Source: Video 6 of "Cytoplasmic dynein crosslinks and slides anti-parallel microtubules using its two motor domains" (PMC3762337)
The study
The authors use purified proteins and human cells to test how cytoplasmic dynein, a minus-end-directed microtubule motor, acts on pairs and networks of microtubules, and which parts of the motor matter.

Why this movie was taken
It tests Dyn1 387kDa, a truncated yeast dynein heavy chain (residues 732-4092) that keeps the motor domain and a portion of the tail intended to include the native dimerization region. This is a cell-free assay with stabilized microtubules of pig brain tubulin. Green: a biotinylated 'track' microtubule fixed to the streptavidin-coated coverslip. Red: a second microtubule, added after dynein had bound the track and not itself fixed to the glass. Dynein carries GFP, but the caption assigns no colour to it. By the methods, imaging is by TIRF in buffer with 2 mM ATP. Single panel, 46 frames; total time 198 s, so about 4.4 s per frame if evenly spaced. No scale bar or microtubule polarity is given.

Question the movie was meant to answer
With this dynein and ATP present, what does the red microtubule do relative to the green one over time?

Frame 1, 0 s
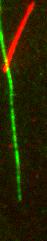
Two stabilized microtubules meet here, and the only parts able to do work are the dynein motors between them. Each heavy chain has a ring of AAA ATPase modules and a stalk tipped with a microtubule-binding domain; ATP cycles drive binding, a linker swing and release, stepping the motor toward the minus end. Dynein normally holds cargo by its tail. This construct lacks the N-terminal tail but is meant to dimerize, so it tests whether the motor domains plus that joint can couple two microtubules, perhaps with one head on each. The track is anchored to the glass, so productive force should move the free microtubule: sliding it, swinging it into alignment, or both. Passive cross-linking would merely hold it, and weak coupling would let it drift off.

At the start, the free microtubule touches the track only near one end, crossing at an acute angle with a short tip projecting beyond and most of its length splayed away. Dynein probably bridges this small overlap, but it is not separately identifiable, and the track's uneven signal could be motor or patchy labelling. The free microtubule stays sharp along its length, so it lies close to the glass. One frame cannot show whether force is acting, and polarity is unknown.

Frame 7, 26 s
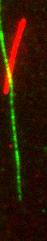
Force is now acting between the microtubules: the free one slides lengthwise past the anchored track, short end leading, at a fairly steady pace, covering nearly a third of its own length in 26 s. Its length stays the same, so the longer tip beyond the crossing reflects transport, not growth. Persistent motion in one direction argues against a purely passive cross-link or random drift, and dynein stepping is the likely source.

The crossing point advances along both the track and the free microtubule. That fits dimers with one head stepping on each filament, although changing geometry also shifts the crossing, so it is not proof. The free microtubule also swings toward the track and curves slightly, with the part near the crossing turning more parallel. Motors pulling there against drag on the trailing length could produce this. The narrowing angle lengthens the overlap, probably letting more dyneins engage, but the filaments still cross and have not zippered together.

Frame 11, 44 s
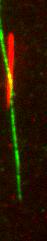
Dynein is probably still driving the sliding: the free microtubule advances in the same direction by roughly another fifth of its length while that length stays about constant. Its average speed is similar to before, but movement starts slowly after 26 s and quickens toward 44 s.

The angle between the filaments roughly halves as the trailing part swings toward the track and the leading tip closes in from the other side. The overlap lengthens, while the earlier curve largely straightens. As the filaments become more parallel, more motors can probably span them, pulling them closer and directing more force along the track. The late speed-up is compatible with this, but a few frames cannot separate it from fluctuation or reduced drag.

They still cross rather than lie fully side by side, so the joint between them both transmits force and pivots. The leading tip dims at 44 s, perhaps because it lifts slightly from the glass; this need not mean loss of tubulin.

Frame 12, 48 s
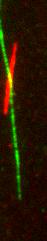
The coupling still slides the free microtubule but does not hold it aligned. In about 4 s both ends move onward in the same direction, by very roughly a tenth of the filament's length or a little less. The trailing end seems to move more than the leading tip, but both ends belong to one stiff filament, so that excess is fading of the trailing tip rather than transport. Meanwhile the filament pivots about the crossing: its two ends swing away from the track on opposite sides, and the angle reopens by a few degrees. The narrowing at 44 s was therefore reversible, not steady progress toward zippering.

The crossing barely shifts along the track while more of the free microtubule passes through it, leaving the joint near mid-length. This suggests that a small group of dyneins in a short overlap transmits force yet allows rotation. Thermal motion or uneven motor pulling could supply the swing.

The leading tip is bright again, supporting brief lift from the glass over tubulin loss. The fading of the trailing tip, with a slightly shorter visible length, likewise probably reflects tilt, not depolymerization.

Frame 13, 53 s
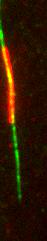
Dynein now appears to couple the two microtubules along nearly the free one's whole length. Within about 4 s its trailing and leading arms swing in from opposite sides onto the track, and it bends to follow the track's curve. Microtubules are stiff, so this conforming bend suggests attachments at several points rather than a single pivot. Probably a thermal or motor-driven swing brought the lattice within reach of dyneins already along the track, whose free heads then captured it. The zippering doubted at 48 s has now nearly happened, though its permanence is untested.

Sliding continues in the same direction, by very roughly a tenth of the filament's length, and it has sped up. Since about 40 s the filament's midpoint has advanced by nearly 2% of its length per second, about twice the roughly 1% per second of the crossed phase. Lining up may let more heads pull along the filament's axis, or free it from the drag of swinging its long trailing arm sideways; the swing and fading tips make a one-frame speed unreliable.

The filaments remain slightly offset, on opposite sides of the track at the two ends, so a shallow crossover probably persists. Full visible length has returned, supporting tilt rather than depolymerization at 48 s.

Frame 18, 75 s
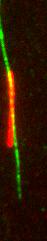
Dynein now transports the free microtubule steadily along the track: both ends advance together, in the same direction as before, by nearly a third of the filament's length in 22 s, while that length stays constant. The speed, about 1.5% of the filament's length per second, is roughly half as fast again as in the crossed phase before 40 s, though slower than the burst while the filaments came together. Alignment may therefore raise speed, because more heads pull along the track or because less effort is lost to sideways drag. These frames cannot tell motor number from geometry.

The large pivoting seen at 48 s does not return. The rear and middle keep following the track's curve, so the alignment is holding there, probably through several bridging dimers that detach and rebind as they step. The leading part instead advances nearly straight beside the track as the track veers away. Filament stiffness probably carries this tip beyond dynein's reach, so coupling is not full-length.

Sustained one-way sliding would suit antiparallel microtubules, where two heads walking toward opposite minus ends add their motions, but polarity remains unmarked.

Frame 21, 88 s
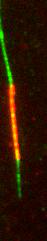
Dynein has recaptured the stray leading tip, and the free microtubule now slides while coupled along nearly its whole length. The tip stays splayed beside the track through 79 s, then joins it within one frame interval and remains there at 88 s. Thermal bending probably brought the lattice within reach of track-bound dyneins, whose free heads bound it. The GFP channel of what appears to be this same event (the paper's Video 7, starting at 79 s here) shows dynein spots along the track both beside the splayed tip and ahead of it, so motors were there to catch it. The separation at 75 s was therefore temporary, not a lasting limit set by stiffness.

The leading part closes the gap completely and now lies on the track, with no offset that can be resolved at 88 s. It dims as it joins, which fits slight lift from the glass as it rides up on the track.

Both ends advance steadily by about 18% of the filament's length in 13 s, before and after capture, at about the speed of the previous interval. Tying down the tip brings no further acceleration, so the dyneins already bridging the rear and middle were probably enough to set the pace.

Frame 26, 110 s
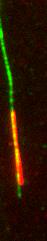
Dynein keeps transporting the free microtubule toward the nearby end of the track. Both ends advance together by about 35% of the filament's length in 22 s with no pause, and that length stays constant. The pace is similar to before or slightly faster, too small a difference to read as acceleration. Only a short stretch of bare track, very roughly a sixth of the filament's length, now lies ahead.

The alignment captured by 88 s loosens slightly at the front. From about 97 s the leading part runs on one flank of the track, with the offset greatest at its tip, while the rear follows closely. The tip is probably beyond the reach of a single dimer, so bridges farther back would be carrying it forward, with filament stiffness setting its direction. Coupling near the tip is therefore reversible, yet sliding does not falter, so those front bridges are not essential to it. The tip's clear signal suggests that it remains near the glass.

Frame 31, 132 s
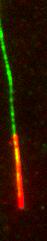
Dynein now pushes the free microtubule past the end of its track. Both ends advance steadily by about a third of the filament's length in 22 s, while that length stays constant. The leading tip closes most of its sideways gap by about 119–123 s, when it reaches the track's end. It then continues without pausing, and by 132 s roughly a sixth of the filament overhangs bare glass.

No track lies beneath that overhang, so dyneins bridging the remaining overlap must be driving it forward. The projecting tip stays straight and bright, so filament stiffness probably carries it along close to the glass. Overlap has begun to shrink without any clear slowing, so losing a little of it does not limit the motors.

The track's end here is probably its minus end. In the matching GFP recording (the paper's Video 7), a bright dynein spot already sits at this end before the tip arrives, as expected where minus-end-directed motors run out of track. A dynein cluster uncovered behind the filament also keeps creeping along the bare track toward the same end, at about two-fifths of the filament's speed. Antiparallel sliding predicts about this: if each head walks on its own filament, the free one should move about twice as fast as the motors. The dynein gathered at the end does not act as a visible brake so far.

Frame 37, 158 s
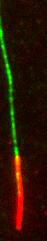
Dynein keeps pushing the free microtubule off the track's end, now over a shrinking overlap. Both ends advance by about 28% of the filament's length in 26 s at constant length, leaving a little over half of it on the track and more than 40% overhanging bare glass.

Sliding never pauses, but it averages roughly a quarter slower than in the preceding two intervals, approaching its pace at the start. Fewer bridging dimers or weak sticking of the overhang to the glass could explain this: in the matching GFP recording (the paper's Video 7), dynein in the overlap falls roughly in step with its length, with about the same density along what remains. A growing pile-up at the track's end is less likely, because the dynein spot there does not brighten as sliding slows.

The coupled rear stays tightly on the track, while the overhang gradually swings sideways and bends near the track's end. That fits a filament clamped by dyneins behind this point and free to deflect beyond it, through thermal motion or glass contact. It has not pivoted or detached, so the remaining bridges still guide and drive it.

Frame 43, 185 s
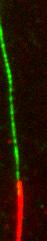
Dynein keeps driving the free microtubule off the track's end, through an overlap now cut to about a third of what it was at 158 s. The trailing end advances by about a third of the filament's length in 27 s without pausing, leaving probably less than a fifth of that length over the track.

Sliding does not weaken as bridges are lost: it starts at the slower pace of the last interval, then quickens by about a third after about 167 s. Over this interval the matching GFP recording (the paper's Video 7) shows dynein in the overlap falling to less than a quarter of its amount. Fewer bridges are therefore unlikely to explain the slowing at 158 s; a fairly small group still moves the filament at close to the aligned speed. The dynein spot at the track's end also fades as sliding quickens, so motors or links crowded there might have been holding the filament back.

The overhang's far end dims at about 172–180 s and returns by 185 s, probably lifting briefly from the glass, so it is not firmly stuck there. The tip also leaves the field, so full length can no longer be checked. Even this short coupled stretch keeps the filament roughly in line with the track, so the remaining dyneins probably still hold it at more than one point.

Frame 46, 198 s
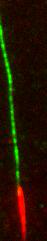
Dynein still holds and pushes the free microtubule at the track's end, but much more slowly. The trailing end creeps forward without a stop or reversal, covering roughly a tenth or less of the filament's length in 13 s, about half the previous pace or a little less. Only a short stub of overlap remains, about a tenth of the filament's length.

Loss of dynein alone does not explain the slowing. In the matching GFP recording (the paper's Video 7) the motor signal in this stub does not fall further, and the spot at the track's end brightens again. Dyneins arriving at the end, with no track ahead to step onto, may keep hold of the free filament and act as a drag; a stub this short may also leave room for too few heads to pull well. The GFP signal does not show which motors are pulling, so this stays a guess.

Between 189 and 194 s the overhang swings sideways while the trailing end stays on the track, as expected of a filament held by a short, flexible joint. Its outer part narrows and fades within view, probably tilting away from the glass rather than depolymerizing.

The movie ends without release. Overall, this shortened dynein supports sustained one-way sliding and reversible alignment, consistent with a dimer bridging both filaments, though which head holds which filament was never resolved.

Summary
Dynein hydrolyses ATP to step toward microtubule minus ends. A dimer with one head on each of two microtubules can therefore convert stepping into sliding, and because the track is fixed to the glass, the free microtubule moves. At 0 s the filaments cross near one end of the free microtubule. It then slides lengthwise in one direction, at constant length, while swinging about the crossing. Its angle narrows by 44 s and reopens at 48 s, but by 53 s it has come into line along most of the track beneath it, probably captured by several dyneins, and it slides faster than while crossed. Its leading tip splays at 75 s, is recaptured by 88 s and drifts again by 110 s without interrupting transport. The tip passes the track's end at about 119–123 s, and the microtubule overhangs increasingly from 132 s. Sliding slows by about a quarter up to 158 s, quickens after about 167 s, then falls to about half or less after 185 s. At 198 s a short overlap still holds it, after travel of more than twice its length.

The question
The free microtubule slides persistently along the fixed one, aligns with it, and is pushed most of its length beyond the track's end without reversing or visibly detaching. The movie answers this clearly for this pair: 0 and 48 s show sliding while crossed, 53 and 88 s show alignment, and 132 and 198 s show transport past the end. It answers only partly why. Directed motion with ATP strongly favours active dynein over passive cross-linking, and suggests that the truncated motor can couple two microtubules. The paper's Video 7 appears to be the same event from 79 s on with the GFP channel added; it shows dynein along the overlap and gathered at the track's leading end. However, neither recording resolves which head holds which filament, and this movie includes no dynein-free or ATP-free control, so one head on each filament remains an inference.

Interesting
1. Speed follows neither overlap nor motor number simply. It is about 1% of the filament's length per second while crossed, nearly 2% as the filaments come together, and about 1.3–1.6% while aligned. It slows at 158 s, recovers by 185 s although overlap and dynein signal have fallen several-fold, and drops to about 0.6% on the last stub, where that signal does not fall further. Geometry and motors held at the track's end may matter more than number. Sure of the pattern in this pair, unsure of the cause. Test: measure speed against overlap and angle while counting bridging dyneins and varying their density.

2. Alignment is reversible: the angle reopens at 48 s, the filaments align by 53 s, and the tip splays and rejoins. Bridges may turn over quickly and act as flexible joints. Sure of the motion, moderately of the interpretation. Test: vary ATP and compare flexible with rigid dimer linkers.

3. The track's leading end is probably its minus end: in Video 7, dynein sits there before the free microtubule arrives, and a dynein cluster moves toward it at about two-fifths of the filament's speed, even on bare track. Motors moving near half the sliding speed suit antiparallel filaments with heads walking on both. Moderately sure of the track's polarity, less of the free filament's. Test: polarity-mark both microtubules and follow single labelled dyneins through the overlap.

